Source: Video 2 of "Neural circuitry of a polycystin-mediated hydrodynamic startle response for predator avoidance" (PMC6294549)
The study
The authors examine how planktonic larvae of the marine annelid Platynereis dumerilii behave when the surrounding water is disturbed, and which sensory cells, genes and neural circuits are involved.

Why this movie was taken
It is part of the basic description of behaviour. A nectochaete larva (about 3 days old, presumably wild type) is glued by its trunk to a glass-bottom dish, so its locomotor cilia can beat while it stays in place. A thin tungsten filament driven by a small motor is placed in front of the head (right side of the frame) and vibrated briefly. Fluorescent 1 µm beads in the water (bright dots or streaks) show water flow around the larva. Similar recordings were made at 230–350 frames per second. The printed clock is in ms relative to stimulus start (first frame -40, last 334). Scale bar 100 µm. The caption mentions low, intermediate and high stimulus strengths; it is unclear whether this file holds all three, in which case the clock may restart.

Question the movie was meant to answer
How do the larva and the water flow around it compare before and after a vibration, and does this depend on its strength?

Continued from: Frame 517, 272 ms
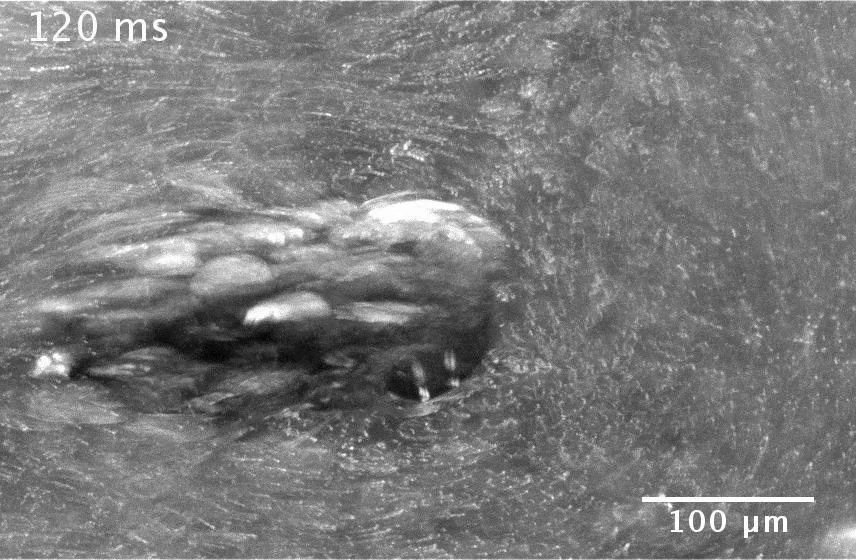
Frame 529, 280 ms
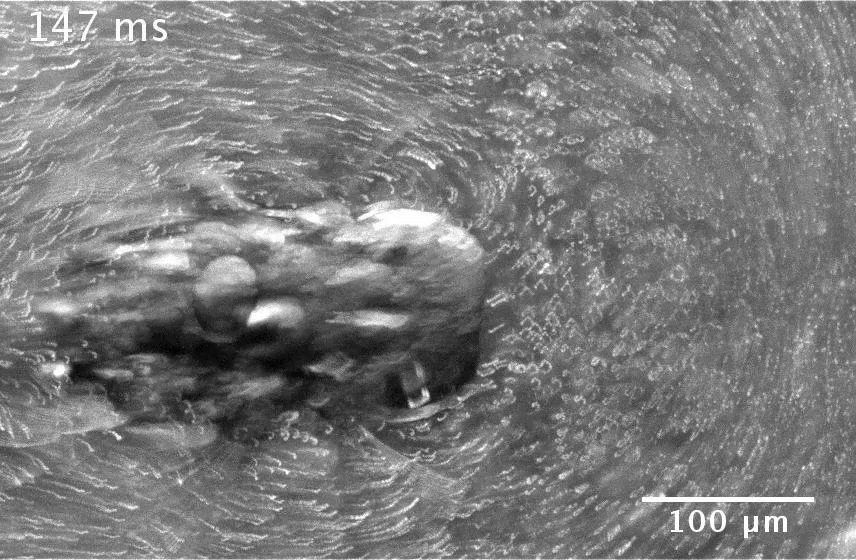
The larva reaches a clear startle posture, with parapodial muscles swinging chaetae out from the trunk while its head cilia stay closed. On the flank with the paired glints, a long, fine bundle just behind the head is faint at 133 ms on the printed clock and distinct by 147 ms. It points outward and forward, so these chaetae have passed perpendicular to the trunk. Pale fans also stand off the rear of that flank, but the opposite flank shows only a smaller spray, so symmetry remains unproven. In the shaken PKD1-1 mutant of the same study the chaetae stay flat, so shaking alone does not raise them.

The head front retreats roughly another 10 µm and the tail spot edges headward, supporting continued longitudinal muscle shortening. The droplets sharpen, which suggests that the shaking is dying down as well as the shortening slowing.

Water moves in concentric arcs around the head, with hooked and looping bead tracks unlike the smooth cruising current. Swinging parapodia and the shortening trunk probably displace it, since folded cilia still line the head margins, though trunk-band beating is not excluded. Raised chaetae may make the larva harder to swallow.

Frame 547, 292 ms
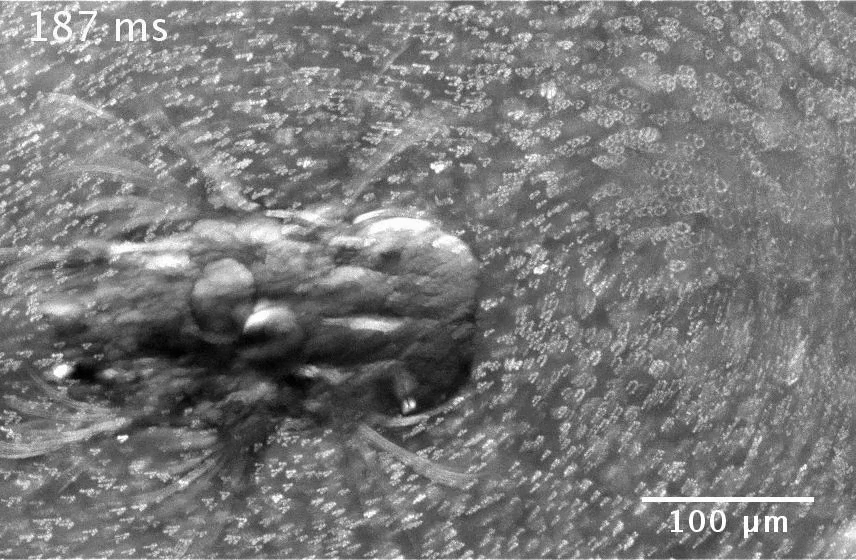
The larva has finished its fast startle movement and now holds the posture, with parapodial muscles on both sides keeping the chaetae spread and the cilia still closed. On each flank a bundle just behind the head points outward and forward, while more posterior bundles point outward or tailward. Wide elevation is therefore bilateral; the apparent asymmetry I noted at 147 ms was probably motion and flow hiding the other side's chaetae.

The head front retreats only a few micrometres more, and the gut droplets and eye-spot glints sharpen by 173–187 ms, so shortening has nearly stopped without visible relaxation. Sustained motor drive probably maintains the contraction.

The curved bead tracks shrink to short dashes over the same interval, while folded cilia still line both head margins. This supports muscle-driven water displacement rather than early trunk-band beating. The second trial's larva was already pumping by 162 ms, so closure lasts longer here than in that trial.

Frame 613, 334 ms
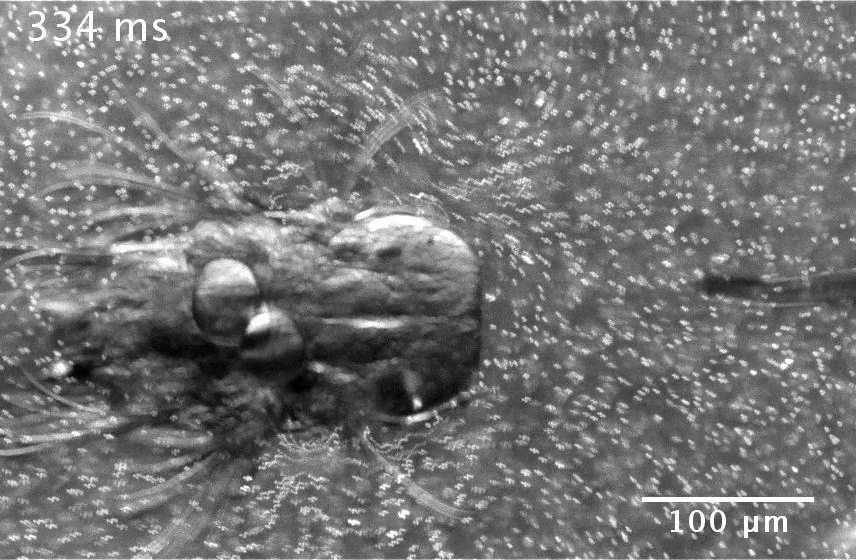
The larva begins to pump again while its muscles still hold the startle posture, so ciliary arrest and muscle contraction end separately. Near 254 ms on the printed clock, short bead tracks appear beside the head on the flank opposite the eye-spot glints. They lengthen and curve through 280–307 ms; from about 280 ms, and more clearly by 307–334 ms, weaker tracks also flank the anterior trunk on the other side.

Arcs of folded cilia still line both head margins, so much of the head–trunk band is probably still closed. On the second flank the new tracks lie between the chaetal bundles, as expected of an anterior trunk band. On the first, the longest lie beside the front of the head, so some head cilia out of focus may already be beating; which band leads is unresolved.

The chaetae stay widely spread on both sides, but the anterior bundles swing slightly away from the head and the head front advances about 4 µm. Parapodial and longitudinal muscles have probably just begun to relax, and far more slowly than they contracted.

The filament still vibrates at 200 ms and settles only around 254–280 ms, so the longer closure in this trial may partly reflect longer stimulation rather than stronger neural drive alone.

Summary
The larva's multiciliated bands pump water past its glued body, while parapodial muscles hold the chaetae along the trunk. Vibration-sensitive cells presumably feed both effectors through neurons, which this movie does not show; other work assigns the startle to collar receptor neurons (PMC12387772). Times are printed-clock times; the clock restarts in each trial, and each image pools roughly the previous 50 ms.

In the first trial, labelled "Closures + No Elevation", flow stopped at about 27–40 ms, returned on one side by 187 ms and on both by 401 ms, while the trunk stayed straight. In the second, "Closures + Low Elevation", in another larva, flow stopped by about 47 ms and bordered both flanks again by 148–162 ms. Chaetae rose by only a few degrees from about 104–133 ms, the tail bundle fanned open, and both persisted at 306 ms.

In the third, "Closures + Wide Elevation", apparently in the first larva again, flow collapsed between about 40 and 66 ms while the vibration shook the body. Chaetae fanned from about 93 ms, the head jerked back by 107 ms, and the chaetae stood wide on both sides by 173–187 ms as the body shortened by roughly 13%. Weak pumping resumed near 254 ms, but the chaetae remained spread at 334 ms.

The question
The movie answers the before-and-after part clearly: a cruising larva draws smooth water currents along both flanks (-40 ms, first trial), and vibration stops its cilia within tens of milliseconds. The response is either closure alone, or closure with low or wide chaetal elevation; the wide startle is unmistakable at 334 ms in the third trial, while the low one is small but measurable.

Dependence on strength is answered only partly. What appears to be the same larva gave closure alone to the first vibration and a wide startle to the third, which stirred the water far more strongly and for longer. This supports a lower threshold for cilia than for muscle, although trial history could contribute. The second vibration did not visibly stir the water more than the first, so its low elevation may reflect a more sensitive larva. The cards name responses, not strengths, and there is one recording per class.

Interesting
First, cilia and muscles start and stop at different times. In the second trial chaetae rise some 60 ms after flow stops and stay raised after pumping returns; in the third, flow returns from 254 ms while the chaetae stay wide to 334 ms. Cilia and muscles may receive separate motor commands, or muscle may simply act and relax slowly. The separation is fairly certain, its cause is not; simultaneous calcium imaging of ciliomotor neurons, motor neurons and muscle would distinguish these.

Second, the early smear of the third larva is mostly mechanical shaking, since the head glints move both ways and an object outside the larva blurs too. A PKD1-1 mutant shaken as visibly in the same study neither retracts nor raises its chaetae. The startle is therefore probably a sensory response rather than passive displacement; I am fairly confident, and stimulating fixed or muscle-paralysed larvae would test it.

Third, ciliary restart can be uneven. In the first trial one side resumed pumping well over 50 ms before the other, and a trunk band preceded the head–trunk band on the late side. In the second, head and trunk bands restarted within about 15–40 ms of each other. In spontaneous arrests the head–trunk band leads by about 19 ms (PMC5531833), so a fixed trunk-first order is unlikely. Independent left and right release, tilt or mounting could explain the asymmetry. Confidence is low; repeated trials with each band imaged directly would help.

